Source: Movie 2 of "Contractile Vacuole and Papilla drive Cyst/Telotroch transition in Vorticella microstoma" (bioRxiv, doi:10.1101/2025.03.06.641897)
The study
The authors film dormant, walled cysts of this single-celled ciliate after a hypo-osmotic shock, which induces excystment (the change from cyst to telotroch, the free-swimming form). They use time-lapse imaging, kymographs, immunostaining and a V-ATPase inhibitor to study how organelles form and how the cell leaves the cyst.

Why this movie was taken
It is part of the basic description of excystment, and a kymograph of the contractile vacuole was made from it. Cysts from 10-14-day cultures in V8 medium (strain ATCC 30897, grown with Enterobacter aerogenes) were resuspended in water and mounted in a slide chamber; no drug is mentioned for this movie. Single panel, greyscale transmitted light, no fluorescent marker, 40x objective, one image every 0.4 s. The printed clock counts seconds from the hypo-osmotic shock (t=0) and runs from 288.8 to 2484.8 s. Scale bar 20 µm. No structures are labelled in the two frames seen.

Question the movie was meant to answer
What changes, if any, occur in the cell and in the cyst wall after transfer to water, when, and where?

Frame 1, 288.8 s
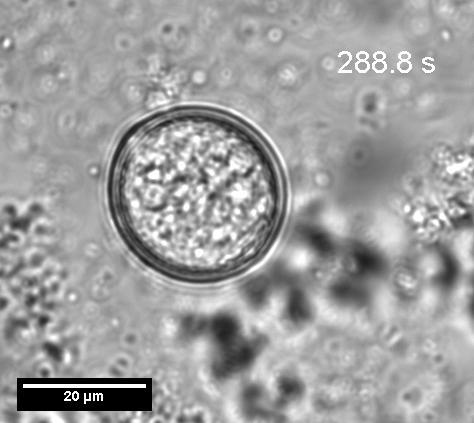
A dormant Vorticella fills its cyst here, nearly five minutes after transfer to water, and shows no clear outward sign of reactivation yet. The resting ciliate has given up its stalk and feeding form and lies rounded up inside a layered protective wall. The wall appears as concentric refractile bands around a nearly spherical cyst about 28 µm across, intact all round and closely fitted to the cell. The cytoplasm is packed with refractile granules, probably stored reserves and other vesicles, which would hide the macronucleus.

Water should enter the hypertonic cytoplasm by osmosis. In active freshwater ciliates the contractile vacuole collects this excess and expels it in cycles, with V-ATPase proton pumping thought to power filling. No large clear vacuole stands out at this focus, so it may be absent, small or out of plane. Just inside the wall on one side, a narrow band of parallel lines separates the granules from the cyst margin; it could be a fold of the cell cortex, a remnant of the oral or ciliary apparatus, or a crease in the inner wall.

The experiment asks whether the cell rebuilds its water-handling and swimming machinery, and whether the wall yields to internal pressure, to local weakening, or to both.

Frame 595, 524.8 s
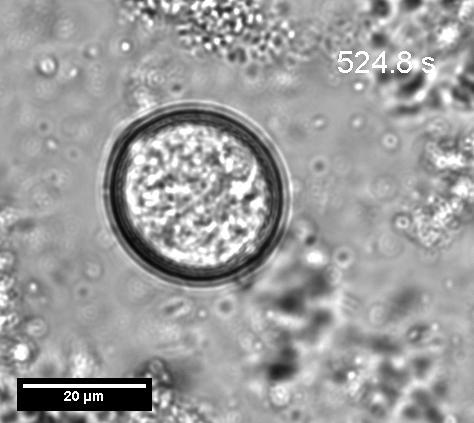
The cyst is still closed and the cell inside it still dormant to the eye almost nine minutes after transfer to water. The wall stays continuous and 28 to 29 µm across, so any water entering has not stretched it. The cytoplasm has not visibly started to move either: its granules keep the same arrangement from about 370 s to 525 s, so the interior behaves like a packed, quiet gel and not a streaming cytoplasm. A brief darkening over one side near 490 to 500 s is floating debris crossing the cyst, not a change in the cell.

A small pale, rounded patch bordered by a bright curved cleft lies near the cell margin on one side. The cleft is already faintly present by about 405 s and holds its place, with no filling or emptying. A fold of the cortex or a remnant of the oral apparatus therefore fits better than a contractile vacuole.

The dark rim looks broader and the granular interior slightly narrower, but focus is drifting, so neither wall thickening nor cell shrinkage can be claimed. Reactivation at this stage, if it has begun, is probably biochemical and out of sight.

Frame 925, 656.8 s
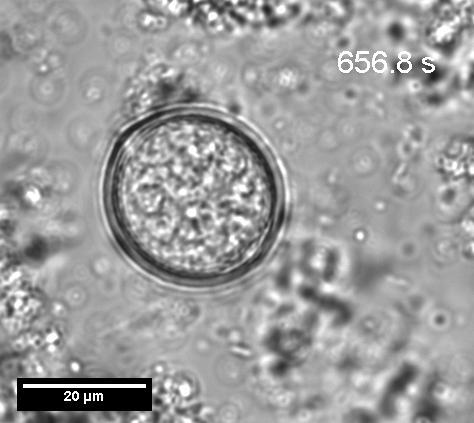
The cell inside the still-closed cyst remains essentially motionless. Between about 525 and 650 s most granules keep their neighbours, and the pattern at 593 s is still recognisably that of 525 s. The abrupt changes of texture near 605 and 657 s coincide with refocusing of the wall, so they do not show stirring. Eleven minutes in water have therefore not yet produced visible cytoplasmic movement, although metabolism may already be restarting. In the ciliate *Colpoda*, a phase of internal streaming comes before the first vacuole pulses (PMC4070682), and this cell has not visibly reached it.

The bright curved cleft near the cell margin stays in about the same place until about 637 s, with no filling and emptying. This argues against an early contractile vacuole and favours a cortical fold or a remnant of the oral apparatus. It is no longer visible at 656.8 s, but the focal plane has moved, so its loss cannot be claimed. No pulsing vacuole can be identified yet.

The wall remains continuous and about 28 to 29 µm across, with no measurable swelling. Its dark rim narrows again here as focus shifts.

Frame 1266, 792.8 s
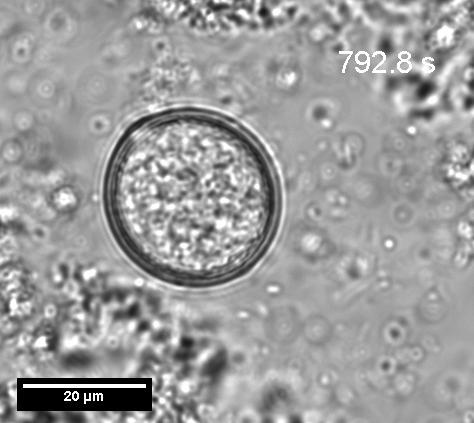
The cell now begins to stir its contents inside the closed cyst, the first clear sign of reactivation. Until about 650 s its granules held their neighbours over 20 s or more; from about 670 s they start to exchange them, and by about 750 s the arrangement is largely lost within 20 s. The wall's focus holds fairly steady through much of this change, so it is not purely focal. The cytoplasm has probably become more fluid as water enters and metabolism restarts, but with no consistent flow direction, motor-driven streaming cannot be separated from passive jostling. In *Colpoda*, internal streaming for several minutes comes just before the contractile vacuole starts to pulse (PMC4070682), so this may be the equivalent step.

The granules look finer toward the end, perhaps from mixing or a slightly different optical plane. A faint rounded outline near the cell centre around 749 s does not persist, so it is not evidence of a filling vacuole.

The wall stays continuous and about 28 to 29 µm across, with no measurable swelling or local thinning. Either net water entry remains small or the wall is stiff enough to resist it.

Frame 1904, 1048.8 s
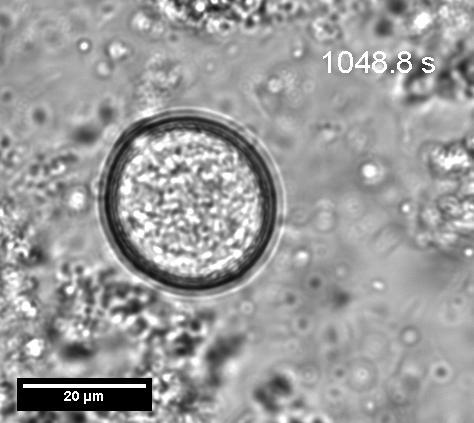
The cell assembles its first contractile vacuole, fills it very slowly and then loses it abruptly. A small ring-like body appears off-centre among the granules between about 850 and 880 s, becomes compact and dark by 920 to 965 s, and stays at the same place, about 3 µm across, until 1036.8 s while neighbouring granules keep rearranging. By 1040.8 s it is gone, and a thin dark slit marks the site for that moment only. Slow growth over two to three minutes followed by loss within 4 s is what filling and discharge would produce; a granule cluster would be expected to disperse gradually. The wall's focus does not change over that step, which makes drift out of plane unlikely. The slit may be the collapsed vacuole, or a channel briefly opened by its water.

The slow filling suggests that the water-collecting system is only just being built, with little V-ATPase or vesicle traffic yet in place, although nothing here reports either.

The wall remains closed, about 28 to 29 µm across, with no measurable swelling, so any change so far is inside the cell.

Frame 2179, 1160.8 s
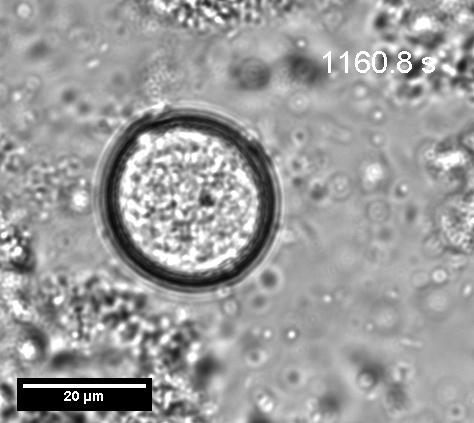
The cell is refilling an early contractile vacuole after its first loss. For about 75 s no distinct body stands out among the granules; then a compact dark one about 2 to 3 µm across builds up again just off the cell centre. It is faint by about 1125 s, clearer at 1141 s and most distinct at 1160.8 s. Its size, off-centre position and gradual growth match the first vacuole, so its return strengthens that reading. The vacuole is probably collecting water slowly, perhaps with V-ATPase helping to drive filling. The two appearances began roughly four minutes apart, slow compared with the typically faster cycles of active freshwater ciliates, and the body is never seen to come and go in between, so this slowness is real. It fits a cell whose water-collecting membranes are still few.

The granules keep rearranging around it. The wall stays closed and about 28 to 29 µm across, so no net swelling is detectable; its darker rim again probably reflects focus.

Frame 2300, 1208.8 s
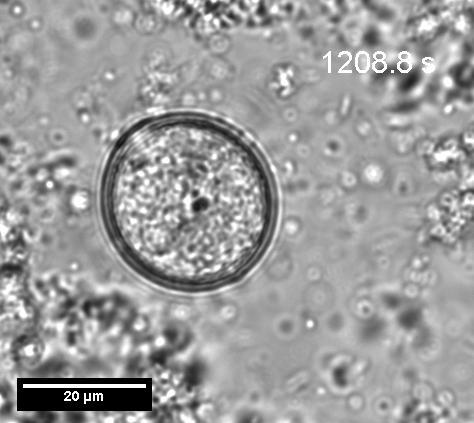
The cell keeps its candidate contractile vacuole through this whole interval, without a visible emptying. The dark body just off the cell centre stays within about 1 to 1.5 µm of its place for 48 s while neighbouring granules rearrange. It becomes fainter and less regular around 1170 to 1200 s, then stands out at about 3 µm across at 1208.8 s. That persistence, even through a focal shift, argues against a chance overlap of granules. If it is a vacuole, water is probably entering it slowly, but its sharper outline may come from refocusing, so growth is not established. A smaller dark spot now lies beside it, perhaps a vesicle that could fuse with it, or simply a granule.

Parallel lines just inside the wall are visible again, resembling the band seen at the start, so the cell may have kept this cortical or ciliary structure throughout. The wall remains closed and about 28 to 29 µm across; its thinner rim reflects focus, not wall loss.

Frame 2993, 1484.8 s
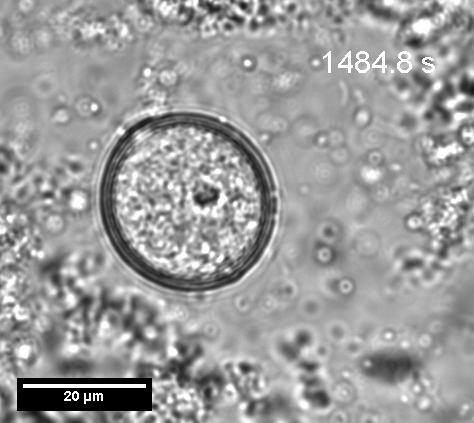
The cell now has a working contractile vacuole, and each cycle is shorter and larger than the last. The dark body present since about 1125 s is last seen at 1228.8 s and gone by 1232.8 s. After about a minute with nothing at the site, it builds again from about 1295 s to a ring about 3.6 µm across and is lost between 1360.8 and 1364.8 s. The next grows from about 1392 s to about 4.2 µm and is lost between 1444.8 and 1448.8 s; another is well grown by 1484.8 s. Successive losses are thus about 130 s and then 84 s apart, against about 190 s between the first and second. Slow growth and loss within 4 s, at one off-centre site, fit filling and discharge far better than focal drift.

A thin dark slit marks the site for a moment after the losses at 1364.8 and 1448.8 s, perhaps the collapsed vacuole or a channel taking its water. Faster and fuller filling probably means more collecting membrane and pumps, perhaps through vesicle fusion and V-ATPase, though neither is visible here.

The wall stays closed, about 28 to 29 µm across, with no local thinning, so where the water finally goes is unclear.

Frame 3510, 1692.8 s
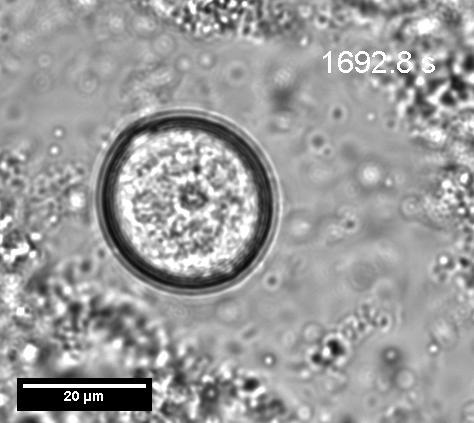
The cell speeds up its contractile vacuole sharply, completing six cycles in this interval. The vacuole is lost at about 1505, 1549, 1585, 1617, 1649 and 1681 s, so the period falls from 56 s to 32 s while its full width grows from about 4.6 to 5.5 µm. Each time it grows over tens of seconds from a small irregular spot to a smooth ring and vanishes within 4 s. A larger vacuole filled in less time means that the cell collects water several times faster than at 1360 s. Added membrane and pumps, perhaps through vesicle fusion and V-ATPase, could account for this, as could faster water entry. By 1692.8 s the next vacuole is already about 4 µm across.

Every loss leaves a short dark slit at the vacuole site for one or two frames. At 1648.8 s the slit continues as a curved track from the vacuole site toward the cell margin. In feeding *Vorticella* the vacuole discharges into the oral cavity, so this track is probably the reforming gullet opened by the expelled water.

The wall stays closed and 28 to 29 µm across, with no visible gap around the cell.

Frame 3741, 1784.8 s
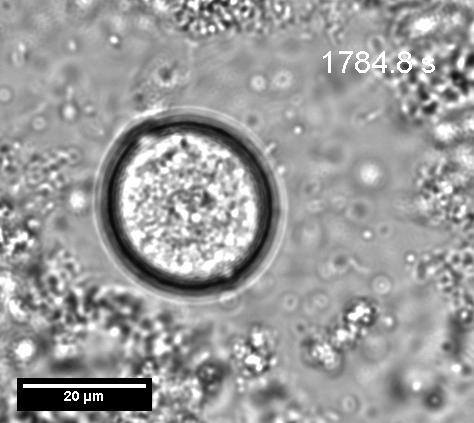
The cell drives its contractile vacuole through four regular cycles here, about 24 to 28 s each. At the same off-centre site the vacuole is lost by 1704.8, 1732.8, 1756.8 and 1780.8 s, and each time it rebuilds to about 5 to 5.5 µm within about 20 s. The wall's focus stays fairly steady through most of these steps, so focal drift is not the cause. The period has thus kept shortening, from 32 s a few minutes earlier. Vesicles probably fuse with the vacuole while V-ATPase helps drive water in.

A dark slit or curved track appears beside the site just after each loss and fades within about 4 to 8 s, so the expelled water probably passes through a defined channel, perhaps the reforming gullet, and not straight into the cytoplasm. By 1784.8 s the next vacuole is only starting.

A 5 µm sphere holds roughly 1% of the cell's volume. With the wall closed and still about 28 to 29 µm across, expulsion probably balances water entering the cell, with the water leaving through a permeable wall or being taken up again.

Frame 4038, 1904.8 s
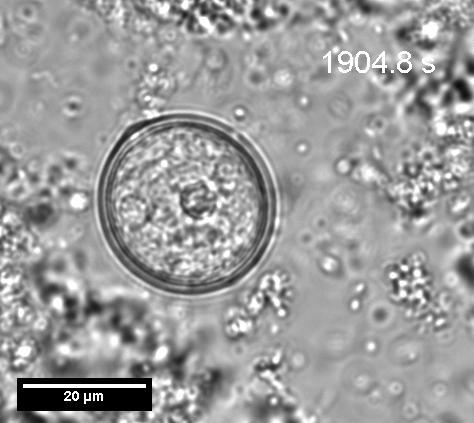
The cell now runs its contractile vacuole at close to its fastest rhythm and fills it to about 6 µm, the largest so far. It empties by 1800.8, 1824.8, 1844.8, 1864.8 and 1888.8 s, that is every 20 to 24 s, and refills in between each time. Full width rises from about 5.5 to about 6 µm, and by 1904.8 s the vacuole is full again. The cell therefore moves roughly 5 to 6 µm³ of water per second through it, well over ten times the rate at 1360 s, probably because it has added collecting membrane and pumps.

The dark cleft beside the vacuole belongs to this cycle: it appears just after each emptying and is gone as the next vacuole grows. At 1800.8 s it runs as an S-shaped track about 10 µm long from the vacuole site to just under the wall. In feeding Vorticella the vacuole discharges into the oral cavity, so the track is probably the reforming gullet carrying expelled water toward the cell surface. A merely collapsed vacuole would not reach so far.

The wall stays closed and about 28 to 29 µm across, with no visible gap around the cell.

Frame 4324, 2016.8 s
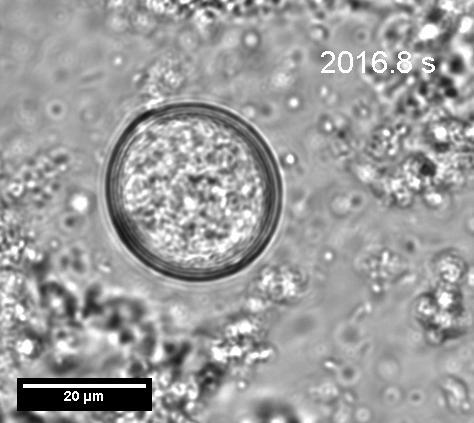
The cell holds its contractile vacuole to a steady cycle of 20 s. Six emptyings, at 1908.8 s and then every 20 s until 2008.8 s, are each complete within 4 s, and each vacuole refills to 5.5 to 6 µm. The shortening of the period has stopped, so the pump has probably reached its full working rate, set by water entry or by the capacity of the collecting membranes.

Filling starts from several small patches that join into a lobed, notched body and then a smooth ring; the lobed forms at 1956.8, 1976.8 and 1996.8 s all lie 8 s after an emptying. Vesicles merging into one growing vacuole explain this better than partial collapse, because discharge is too quick to leave such a series. A dark hooked track beside the site follows each loss, clearest at 1948.8, 1968.8, 1988.8 and 2008.8 s, and fades within 4 to 8 s. It is probably the reforming gullet opened by the expelled water.

At 2016.8 s the next vacuole is only beginning. The wall remains closed and about 28 to 29 µm across, so pumping has not visibly led to cyst swelling or opening.

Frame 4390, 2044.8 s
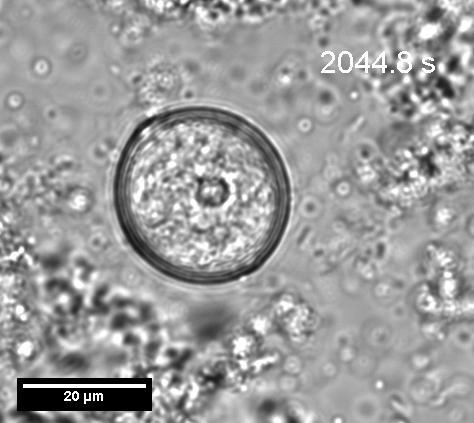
The cell runs its contractile vacuole on a cycle of roughly 20 s here, and one discharge and refill can be followed in steps. The vacuole is a clear ring about 5.5 µm across at 2024.8 s and gone by 2028.8 s, so emptying takes 4 s or less. In its place a dark, S-shaped track leads from the vacuole site to a bright arch just under the wall. By 2032.8 s the track has mostly closed. The vacuole returns at the same site as a small patch about 3 µm wide at 2036.8 s, a ring of 4 to 5 µm at 2040.8 s and nearly full size at 2044.8 s, a refill of about 12 to 16 s. This order, vacuole lost as the track opens and track closed before refilling, fits water being expelled into a reforming gullet that ends at the cell surface. V-ATPase-driven water uptake and vesicle fusion probably fill the vacuole again.

Each cycle handles roughly 1% of the cell's volume, so the whole volume could pass through in about half an hour. With the wall closed and still 28 to 29 µm across, expelled water must cross the wall or be taken up again, and neither is resolved.

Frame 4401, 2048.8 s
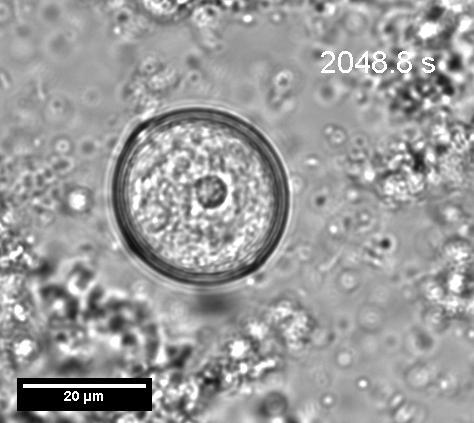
The cell has its contractile vacuole in the full, pre-discharge part of the cycle. Over these 4 s the vacuole stays at the same site and about 5 to 5.5 µm across, but its outline changes from an uneven ring, notched on one side, to a smooth, nearly perfect circle. The last vesicles probably finish merging with it, and its membrane then draws up into a sphere. In *Paramecium*, membrane tension rises and rounds the vacuole shortly before discharge, so the same may be happening here. The vacuole's darker, more even interior may partly reflect a small focal change.

With no measurable gain in width, most of the filling was over by 2044.8 s. The vacuole has now gone at least 16 s since it was last seen absent, which still fits a cycle of roughly 20 s.

The wall remains closed and about 28 µm across, so this cycling still proceeds without visible cyst swelling, and no exit route is resolved.

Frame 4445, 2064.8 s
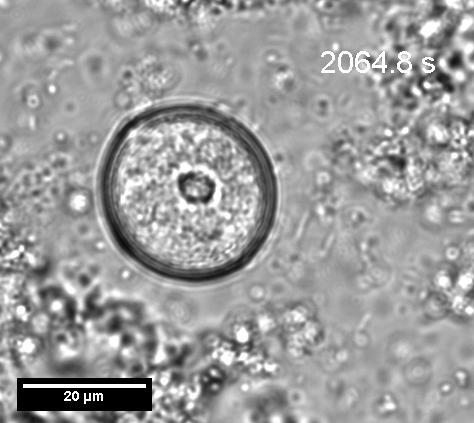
The cell discharges its contractile vacuole and refills it, completing a cycle of about 20 s at one site. The smooth, full vacuole is gone within 4 s, by 2052.8 s, which fits rounding just before discharge. Refilling is slower: a small irregular patch at 2056.8 s becomes lobed and 4 to 5 µm wide at 2060.8 s, then an uneven ring about 6 by 5 µm at 2064.8 s. Lobes during growth favour vesicles merging over partial collapse as the source of the earlier notched shapes, with V-ATPase probably helping to draw water in.

A dark slit about 5 µm long appears beside the vacuole site just after emptying and is no longer distinct 4 s later. Its timing fits a cavity briefly opened by expelled water, perhaps the reforming oral cavity, but a collapsed vacuole could look similar.

The closed cyst shifts about 2 µm past stationary debris, perhaps passively, but stays about 28 to 29 µm across.

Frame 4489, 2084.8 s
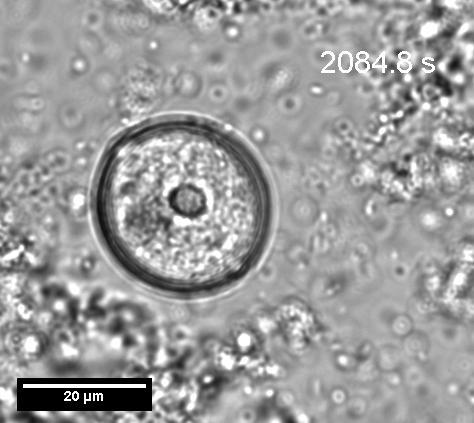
The cell completes another contractile vacuole cycle of about 20 s and shows the path of its discharge. The vacuole rounds up to 5 to 6 µm by 2068.8 s, is gone by 2072.8 s, then refills from an irregular outline at 2076.8 s to a full oval at 2084.8 s.

Just after emptying, a dark slit appears again at the vacuole site, with a curved band arching from it toward the cyst margin; both are lost as refilling begins. Slit and arch together repeat the S-shaped track seen after the emptying at 2028.8 s. This repeated timing and shape strengthen the idea that expelled water briefly opens a reforming gullet and oral cavity, ending just under the wall. A collapsed vacuole alone would not explain the arch.

The cytoplasm shows no sustained streaming or turning. A diffuse dark patch that crosses the cell is a floating clump out of focus, which was outside the wall at 2044 to 2053 s before it drifted over the cyst. No cilia are resolved. The wall stays closed and about 28 to 29 µm across.

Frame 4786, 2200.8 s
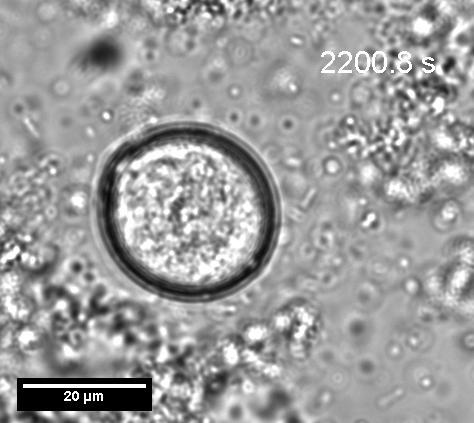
The cell keeps cycling its contractile vacuole at one site, and two discharges are caught midway. The vacuole empties at about 2089, 2109, 2129, 2149, 2172 and 2197 s, so the period is steady at 20 s and then lengthens slightly to about 24 s. Its full width holds at about 6 µm, so the amount of water per cycle has levelled off.

At 2124.8 s the vacuole is already smaller, about 5 µm, while a dark slit about 5 µm long has opened against its side; 4 s later the vacuole is gone. The same pairing recurs at 2168.8 s. Slit and vacuole therefore coexist during discharge, so the slit is a separate cavity that receives the water, probably the reforming gullet, and not the collapsed vacuole. After each emptying a dark curved band also shows just inside the wall, clearest at 2148.8 s, where a reforming oral cavity would open.

By 2200.8 s only a dark streak marks the site, just after a discharge. One stretch of wall looks slightly flattened, as it already did faintly before, but the cyst remains closed and about 29 µm across.

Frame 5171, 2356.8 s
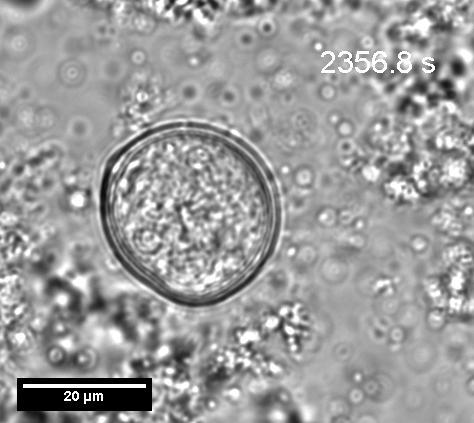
The cell slows its contractile vacuole but makes it larger, while the cyst outline starts to change. The vacuole empties by 2228.8, 2260.8, 2288.8, 2320.8 and 2352.8 s, a period of about 28 to 32 s against 20 s before. Its full width rises from about 6 to 7 µm, so the water moved per second stays about the same, near 5 to 6 µm³. Longer filling of a bigger vacuole suggests that the trigger for discharge now comes later, or that expulsion meets more resistance; the frames cannot say which.

Each emptying opens a dark slit beside the vacuole site, with a curved band near the cyst margin. By 2352.8 s the two nearly join as one track ending under the wall, as a reforming gullet and oral cavity would, and the band is broader than at 2148 s.

At 2352.8 to 2356.8 s a sharper focus shows one side of the wall flattened by about 1.5 µm and meeting a blunt corner, well away from the curved band. Uneven wall yielding or internal pressing could cause this, though the change of focus hides its onset. The wall is continuous and about 30 µm across, perhaps slightly wider than before.

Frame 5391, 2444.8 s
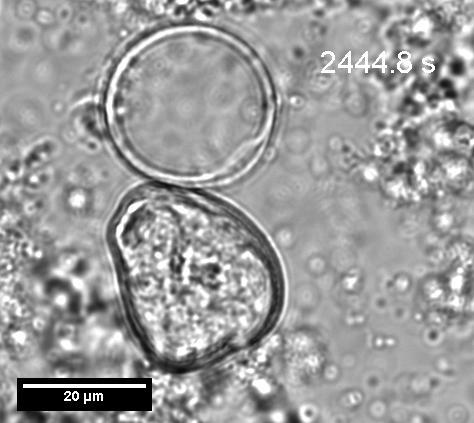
The cell hatches through one narrow opening, at the blunt corner beside the flattened wall, so this was probably real local yielding. The corner sharpens from about 2389 s, bulges into a pear-shaped tip by 2400.8 s and is a blunt protrusion at 2412.8 s. The cell then bursts through: at 2416.8 s it is half out, pinched to about 12 µm, and by 2420.8 s it is free. Half a minute of slow bulging followed by escape within 8 s fits internal pressure on a locally weakened wall that suddenly gives way. The outer shell springs back round, about 28 µm across, and recoils about 17 µm.

The contractile vacuole empties once more as the corner sharpens (2384.8 to 2388.8 s), then refills to about 6 µm and is carried out nearly full, teardrop-shaped at 2416.8 s. It is lost by 2428.8 s and refilling at 2444.8 s.

From about 2396 s a dark pocket widens under the wall where the discharge track ends, probably the oral cavity enlarging. The exit lies far round from it, and a clear space opens behind the cell on that side. Expelled water, or water drawn through the wall, must fill it and could push the cell out. The free cell is bordered by layered bands, perhaps an inner cyst layer. No cilia are resolved.

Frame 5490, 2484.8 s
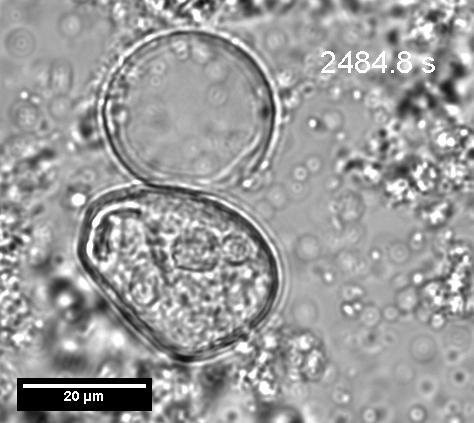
The cell has escaped its outer shell but probably not all of its cyst covering. Paired parallel lines still border it at 2472.8 to 2484.8 s, as a thin inner cyst layer would; in *Colpoda*, the cell leaves the outer wall still inside a flexible inner one (PMC4070682). A thick pellicle remains possible. The cell stays in contact with the shell and does not swim. Its outline relaxes, growing broader in one direction and shorter in the other as the notch at its margin smooths out, so this is mainly a change of shape or orientation and does not by itself show swelling.

The contractile vacuole survives hatching: ragged at 2444.8 s, it is round and 6 µm wide by 2452.8 s and an oval of about 7 to 8 by 6 µm at 2484.8 s. It does not empty in these 40 s, although before the final bulging it emptied about every 32 s, so the cycle has probably slowed or paused outside the shell.

A dark slit lies beside the vacuole, and a dark pocket under a bright curved band persists at one corner, as a reforming gullet and oral cavity would. Two other rounded bodies, 4 to 5 µm wide, may be vesicles or food vacuoles. No cilia are resolved.

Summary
A dormant *Vorticella* restarts its internal machinery inside a closed cyst, then escapes through one opening. Until about 650 s after transfer to water its granules hardly move; from about 670 s they mix, and by 880 s a contractile vacuole is forming just off the cell centre. It first empties at about 1040 s and then speeds up steadily: its period falls from about 190 s to 84 s by 1450 s, 32 s by 1620 s and 20 s by 1900 s, while its full width grows from about 3 to 6 µm. Each emptying takes 4 s or less and opens a slit, later an S-shaped track, from the vacuole to just under the wall, probably the reforming gullet and oral cavity. From about 2200 s the cycle slows to about 32 s and the vacuole reaches 7 µm. About 40 emptyings precede hatching. Vesicle fusion and V-ATPase activity probably drive filling. The cyst stays near 29 µm throughout, or at most widens slightly to 30 µm at the end. A corner of the wall then bulges from about 2389 s, the cell is half out at 2416.8 s and free by 2420.8 s, and the outer shell recoils to a round form. The cell, probably still in an inner cyst layer, keeps its vacuole to 2484.8 s but does not become a visible swimming telotroch.

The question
The movie answers much of it. Within the cell, mixing starts at about 670 s; an off-centre vacuole appears at about 850 to 880 s, first empties at 1036.8 to 1040.8 s, accelerates until about 1900 s and slows after 2200 s. A discharge track forms beside it, plainly seen at 1800.8, 2028.8 and 2072.8 s, and discharge into it is caught midway at 2124.8 s. A pocket under the wall widens from about 2396 s. The wall shows no clear change until about 2352 s, then yields at one corner between 2389 and 2420.8 s. Whether vacuole pumping causes rupture is not shown: there is only sequence, with no inhibitor, pressure measurement or tracer. Frames 4 s apart limit the timing of each discharge, and refocusing near 2350 s hides the onset of wall flattening.

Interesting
1. Each emptying opens a track that runs from the vacuole to under the wall and closes before refilling. It is probably the gullet, and repeated discharge may help to shape the oral cavity that widens just before hatching. Confidence is moderate to high for a discharge channel, low for the shaping role. Label oral cilia for tubulin, image at high speed, and ask whether blocking V-ATPase prevents the cavity from widening.

2. Water flow through the vacuole rises from roughly 0.1 to 5 or 6 µm³ per second by 1900 s and then stays near that level, even as the rhythm slows and each pulse grows. The pump may saturate, while back-pressure inside the cyst delays discharge. Confidence is high for the rhythm, low for the cause. Vary external osmolarity and measure period, full size and hatching time together.

3. The wall opens far round from the discharge track, and a clear space appears behind the emerging cell on the track's side. Water expelled there could push the cell against a weak spot. Confidence is low, since water drawn in through the wall would look the same. In *Colpoda* a non-pulsing vacuole expands until the outer wall ruptures (PMC4070682), whereas here the vacuole still pulses as the wall gives way. Follow an impermeant dye outside the cyst, and stain the wall layers to find the weak site.

